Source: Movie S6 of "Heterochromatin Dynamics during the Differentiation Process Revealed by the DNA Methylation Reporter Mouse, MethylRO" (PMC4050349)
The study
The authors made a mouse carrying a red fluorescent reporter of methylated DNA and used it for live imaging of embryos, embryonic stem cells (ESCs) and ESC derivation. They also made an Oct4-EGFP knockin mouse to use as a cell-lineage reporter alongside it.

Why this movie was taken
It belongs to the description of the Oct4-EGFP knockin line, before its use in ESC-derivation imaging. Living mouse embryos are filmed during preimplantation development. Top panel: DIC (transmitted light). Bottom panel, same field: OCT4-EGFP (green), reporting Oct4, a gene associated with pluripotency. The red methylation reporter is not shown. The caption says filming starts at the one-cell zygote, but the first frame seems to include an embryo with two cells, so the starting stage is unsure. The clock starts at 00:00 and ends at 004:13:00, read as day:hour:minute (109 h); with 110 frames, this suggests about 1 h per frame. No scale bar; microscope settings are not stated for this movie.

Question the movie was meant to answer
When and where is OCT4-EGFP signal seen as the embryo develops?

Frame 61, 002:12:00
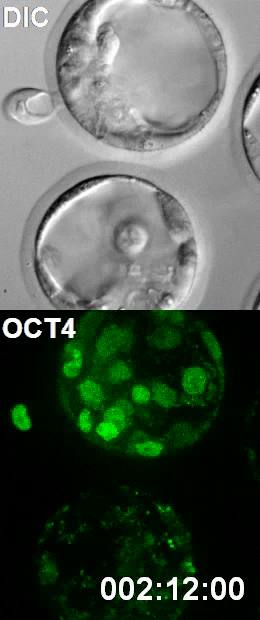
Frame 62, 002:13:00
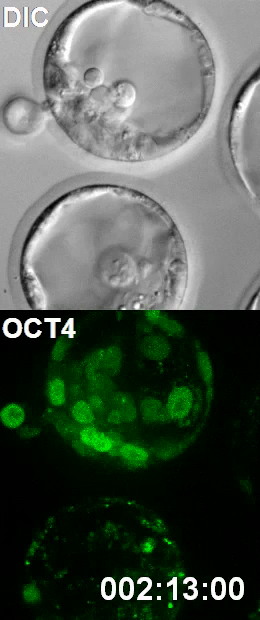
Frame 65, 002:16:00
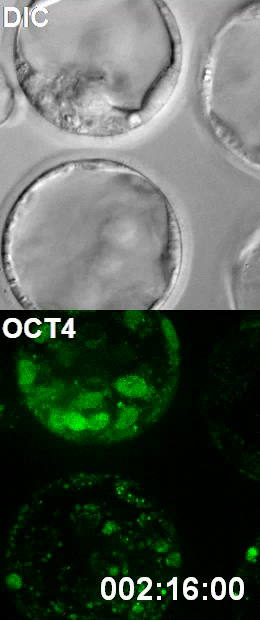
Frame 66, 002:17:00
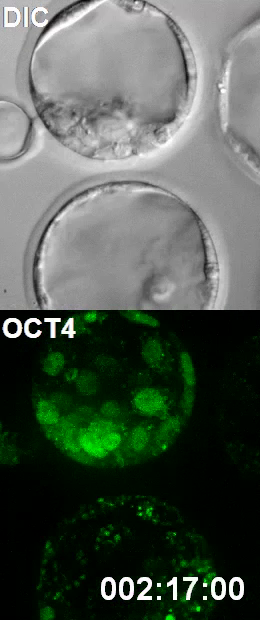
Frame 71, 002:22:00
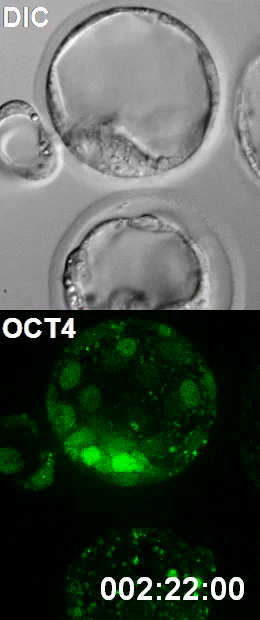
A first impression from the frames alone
The herniated vesicle inflates and deflates partly out of step with the parent blastocoel. Seen: cytoplasm and an OCT4-EGFP nucleus pass through the zona, and within hours the hernia is a clear, thin-walled vesicle. It crumples around frame 74 while the parent stays full, refills by frame 75, and is well inflated at frame 85 while the parent wall is buckled. Established: trophectoderm makes a lumen by sealing junctions and pumping ions. Inference: a very few trophectoderm-like cells may form a second, self-pumping lumen, with the neck sealed by cells. This would make it a natural minimal blastocoel. A valve-like neck fed by parent fluid is the main alternative. It is one embryo, and the hernia is not always in focus.

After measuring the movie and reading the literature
Tiny escaped cell bubble empties and refills
In one mouse embryo, a few cells squeezed out of the shell and formed a clear bubble that usually filled and emptied with the embryo's own cavity but sometimes changed size alone, much as larger outside portions of hatching mouse embryos are known to do.

The tests that would show whether the escaped bubble pumps its own fluid (dye continuity, fast 3D volumes, pump and junction staining, cutting the neck) cannot be run on this movie. What follows concerns one bubble on one embryo, at one image per hour.

The event is real. At frame 60 a solid bleb crosses a thick zona; at 61 it holds an OCT4-EGFP nucleus and a clear lumen; by 63 it is a thin-walled vesicle, and by 68 it contains two or three green bodies. That they are trophectoderm is inferred.

I measured vesicle and parent by hand and checked with edge and green-signal measures. Of 12 measurable hourly steps, both lumens changed together in 5, the vesicle changed alone in 2, and 5 were unresolved. None was reproducibly opposite. Of 2 two-hour steps, one was: from 86 to 88 the vesicle collapsed to a stub while the parent grew. The lone changes are the crumple at 74 and refill at 75, which both measures confirm (61 against 74 and 85 px by hand; 68 against 83 and 96 by edges) with a flat parent. The vesicle is inflated at 85 while the parent has buckled, but whether it grew then is unclear.

Several results weaken independence. Both collapse at 75-77. My first reading, that the vesicle shrinks at 77-79 while the parent refills, failed the second measure; it merely stays compact, a lag of one to two hours. Sizes correlate positively overall (rho 0.51).

Coupling is therefore partial. The lag argues against a freely open neck, but a plug or valve would produce it. The vesicle is at most a tenth of parent volume, so filling it from the parent at 74-75 would change parent radius by about 1.4 px, below error. Self-pumping is not excluded and not shown. Late loss of clear nuclei, multiple blebs at 74 and the final stub also fit failing cells.

The source paper does not mention the vesicle, although Figure S3E prints frame 61 with it in view; Figures 5 and 6 do not show it. Three other movies showed none in sampled frames.

The nearest work, PMC5383253, reports collapse of the outside portion in 64 of 74 figure-of-eight hatching mouse blastocysts, with no inside collapse, and pump and junction proteins outside; its authors favour flow from inside to outside. Related papers describe small openings and herniated blastocoels. What remains new is only the very small size and the mixed coupling in a single embryo. I rate it a new case of a known kind, of low interest.

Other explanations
1) Parent-fed vesicle with a plugged or valve-like neck and a leaky wall (about 0.55). For: hernia is at most about 10% of parent volume, so the 74-75 refill needs a fall of only about 1.4 px in parent radius, below error; 5 of 12 steps go together; PMC5383253 favours inside-to-outside flow. Against: nothing direct; the lag needs a blocked neck.
2) Self-pumping sealed few-cell lumen (about 0.15). For: two hernia-only steps; lag at 77-79; hand-fitted refill of 4.3 px/h at 79-82 is close to the parent's 5.0 px/h at 77-80, although the hernia rate is not confirmed by a second measure. Against: shared collapse; the 74-75 refill (8 px/h) is faster than any hourly parent refill measured; after f79 the hernia shows mainly puncta and no clear OCT4 nucleus.
3) Swelling vacuole or blebs of one or two damaged cells (about 0.25). For: lumen within 1 h beside one nucleus at f61; multiple blebs at f74; late puncta; stub with little green at the end. Against: repeated refilling over 25 h, more than one green body.
4) Focus, rotation or cropping artefact as the main cause (about 0.05). Against: about two-fold height changes with the neck in view. It does affect f65, 72, 84 and 87, and could contribute to f74.

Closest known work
Nearest: PMC5383253 (opened), mouse IVF blastocysts by time-lapse. Same: the part outside the zona expands, collapses and re-expands; outside collapse in 64/74 and inside collapse in 0/74 figure-of-eight embryos; ZO2, CDX2 and Na/K-ATPase similar outside; the authors suggest inside fluid flows out. Differs, and all that is left as new: a vesicle of only about 2-3 cells and at most about 10% of parent volume, with a shared collapse as well as lone changes, in one embryo.
PMC4682972 (opened): herniated blastocoels through small openings with ICM splitting; no fluid dynamics.
PMC3606362 (opened): 10 micron laser openings, early hatching and entrapment; no vesicle dynamics.
PMC11532623 (opened): review of figure-of-eight hatching and twinning; no few-cell vesicle in the passages read.
PMC5911372 (opened): drilled zonae and hatch dynamics; no passage on collapse found.

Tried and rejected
Automatic parent outline from green: merged embryos, discarded. Edge-based parent radius: agrees with hand fits within about 3 px except f78 and f85, each about 5.5 px lower by edge. Edge-based hernia height: usable at f73-77; contaminated by the parent wall or the search window at f78-86. Hernia shrinking at 77-79: withdrawn after a second measure. Hernia growth at 83-85: withdrawn, measures disagree. Reading f84 and f87 as collapse: rejected, vesicle off frame or not visible. Strict anti-phase: rejected. OCT4-EGFP as viability measure: inconclusive because puncta rise across the field. Volume balance: expected parent change is below error.

